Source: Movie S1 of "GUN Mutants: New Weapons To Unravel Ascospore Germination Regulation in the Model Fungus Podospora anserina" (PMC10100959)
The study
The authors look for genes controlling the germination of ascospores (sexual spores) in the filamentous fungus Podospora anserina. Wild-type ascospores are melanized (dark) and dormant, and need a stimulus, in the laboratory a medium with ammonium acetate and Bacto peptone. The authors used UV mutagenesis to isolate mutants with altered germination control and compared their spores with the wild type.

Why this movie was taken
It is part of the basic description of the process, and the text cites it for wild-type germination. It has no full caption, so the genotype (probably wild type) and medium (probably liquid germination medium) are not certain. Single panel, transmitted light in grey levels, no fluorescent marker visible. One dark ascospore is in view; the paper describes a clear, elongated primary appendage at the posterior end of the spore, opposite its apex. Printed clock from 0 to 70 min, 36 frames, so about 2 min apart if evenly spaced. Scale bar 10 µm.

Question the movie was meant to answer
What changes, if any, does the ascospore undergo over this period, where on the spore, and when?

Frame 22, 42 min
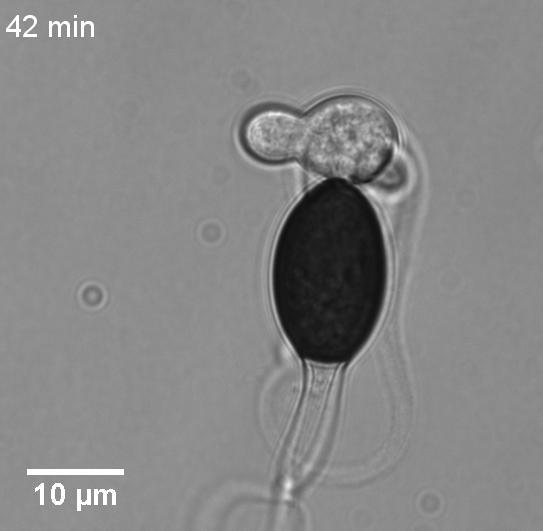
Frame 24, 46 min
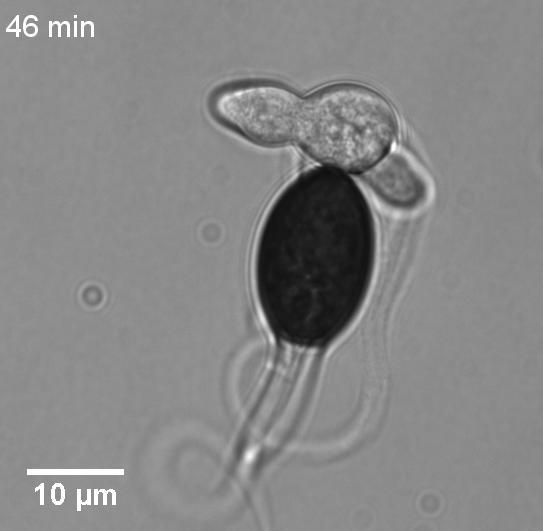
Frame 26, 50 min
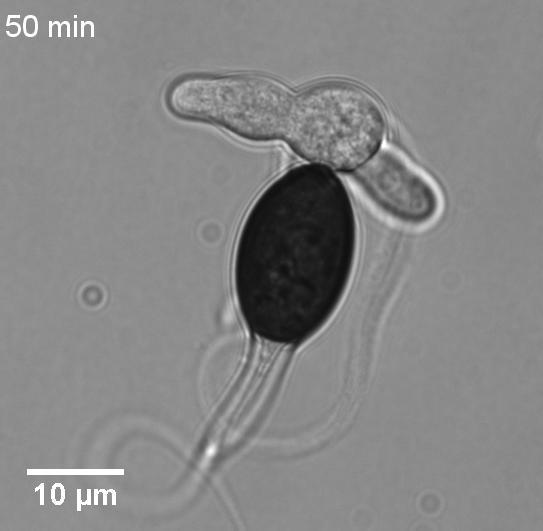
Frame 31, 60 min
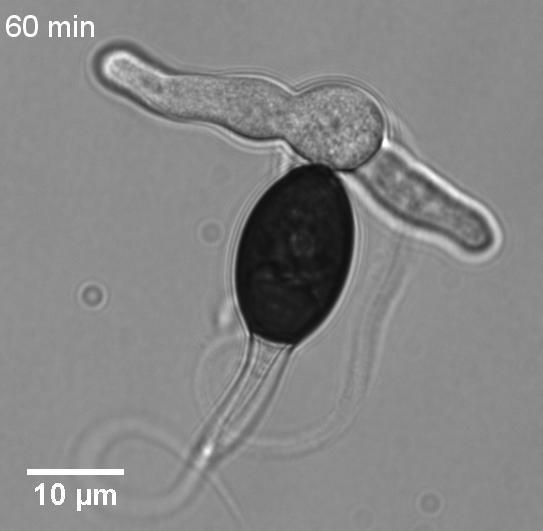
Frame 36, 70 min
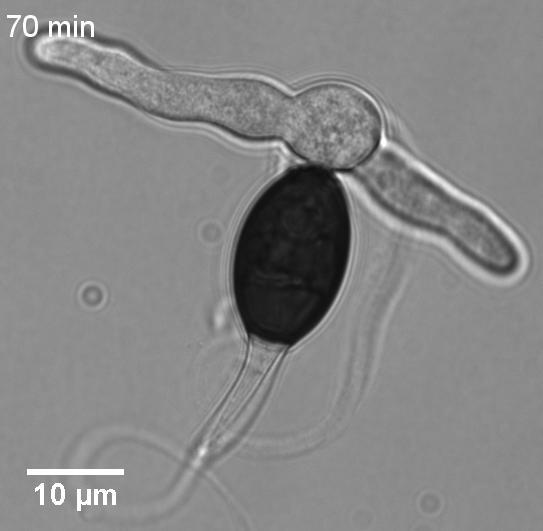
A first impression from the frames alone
A changing transverse boundary appears inside the dark spore while both germ tubes grow. From about 54 min the frames show dark and pale lines across the spore, about two thirds of the way back from the apex. They are curved at 54 min, multiple and roughly parallel at 56-60 min, faint at 62 min, oblique at 64-66 min and sharp at 70 min, with a smoother region behind. The spore hardly rolls by then, so the internal structure itself is probably changing within 2 min intervals. The position is stable but the form is not, which fits a large posterior vacuole (tonoplast) better than a finished cross-wall. Other readings are a septum in formation, or membrane or inner wall folding away from the rigid coat as cytoplasm leaves. The background does not mention any compartment at the end opposite the germ pore.

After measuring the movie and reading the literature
Inside of germinating spore reorganises behind growing tubes
In the one spore filmed, a shifting boundary appears across the rear third while two germ tubes grow, perhaps the edge of a vacuole filling space that cytoplasm leaves, though nothing in the movie identifies the structure.

This is one spore in one movie, with no marker, z-series or repeat. What can be tested is whether the boundary exists; its identity cannot be tested here.

It exists. The Podospora ascospore passes enough light to follow its contents. The body is nearly featureless while the bubble swells, then coarsens in the rear by about 42-46 min, after the two tubes emerge. From 54 min a line crosses about two thirds of the way from the apex. Zone contrast is three times the dormant value (0.138 against 0.046). Its gradients exceed the early maximum for transverse orientation in 8 of 9 late frames, whereas an anterior zone does so in 0 of 9. The exception is 54 min, where the line is curved.

It is not a mark on the coat. From 54 to 68 min the outline superimposes at r=0.995 or more, while the rear interior gives 0.26-0.71; the dormant rear gave 0.81-0.88 by the same kind of raw correlation. Axis and edge sharpness are steady then. A depth-only focus effect is unlikely but remains.

Several results limit the first reader's account. Interior decorrelation began long before the line and also occurs anteriorly. The transverse signal is already raised in 3 of 4 frames at 46-52 min, but the spore was turning and its edge softened, so onset is uncertain. At 64-68 min the rear was partly stable (0.67-0.68), so change is not complete in every interval.

What is it? Bubble and tubes reach about 1270 um3 by 70 min beside a body that stays near 1310 um3. Vacuoles commonly fill such space in fungi (established knowledge), and the smooth cap and folded boundary fit a vacuole edge. The paper's single unmelanised germinated spore contains a large rounded compartment, although it is central and in a mutant; ungerminated gun1-null spores also have compartments. Podospora hyphae carry vacuoles behind the apex. All of this is indirect, and I put vacuolation at 0.6.

A finished rigid wall does not fit the early forms. The straight double line at 70 min could be a septum beginning, and the movie stops there. Membrane folds or lipid bodies are also possible.

The text and supplement do not mention the structure, and Fig 8 places a possible septin ring at the pore, not here. What is left as new is a time course in one melanised spore, of a kind already visible, undescribed, in Fig 1B. Vacuolar and septum stains in many spores, filmed past 70 min, would decide it.

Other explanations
1. Septum, or retraction septum, cutting off the rear (0.15). Seen for: straight double line at f36, stable position, rear partly persistent in f33-35. Against: curved, folded and displaced in f28-31 and no clean line in f35, so a finished rigid wall does not fit. A septum forming late is untested.
2. Membrane or inner wall folding from the coat (0.10). For: folded lines, oblique bright strip at the rear right wall in f32-36. Against: no general gap is seen and tubes keep growing. Untested with a membrane dye.
3. Lipid bodies or other inclusions (0.09). For: lipid droplets are mentioned in the Methods; inclusions are visible in ungerminated gun1-null spores. Against: the cap is smooth and not obviously refractile; identity untested.
4. Focus, tilt, surface or compression artefact (0.06). For: very dark body, compressed file, turning and edge dip in f22-27. Against: fixed axis and edge sharpness in f28-36; static outline; dormant interior r 0.81-0.88 by the same method; blurring a dormant frame does not raise the ratio (0.87 to 0.67); the anterior zone is negative in 9 of 9 late frames. A depth-only focus change cannot be wholly excluded.

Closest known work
Nearest opened: PMC10100959 (source): Fig 1B shows a large compartment in a germinated unmelanised spore, central, static and undescribed. What is left as new is only the time course and posterior position in one melanised spore.
PMC7175800 (opened at passages): same fungus; spherical vacuoles behind the hyphal apical region; mycelium, not germinating spores.
PMC10964749 (opened at passages): cytoplasm retraction and septa in mycorrhizal hyphae; other organism, from tips, relevant to rival 1.
PMC2276476 (opened at passages): Colletotrichum conidium gains a septum before its germ tube; different spore and order.
PMC9964885 (opened at passages): Neurospora ascospore buds; body interior hidden by wall and melanin.
PMC8002430 (opened, no match for vacuole, prosilition or septum). PMC3364969 (opened at passages): germination outcome only.
Older ultrastructure papers were not reachable, so failing to find it is weak evidence of novelty.

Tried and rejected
Focus change seen at the outline (constant edge sharpness f28-36) and in-plane rotation (0.3 deg) rejected as the cause in those frames. Illumination step at f7 (177 to 140) is earlier and normalised by SD/mean. Whole-axis peak tracker picked anterior structures in f32 and f35, so a rear window was used; dark-band minima in that window still wander (15-48 px) and were not used for position. Row-mean minimum was dominated by the rear wall. Blur of a dormant frame did not create the line. 'Changes completely in every 2 min interval' was narrowed because f33-35 partly persist. 'Only posterior' was rejected because the anterior also changes.

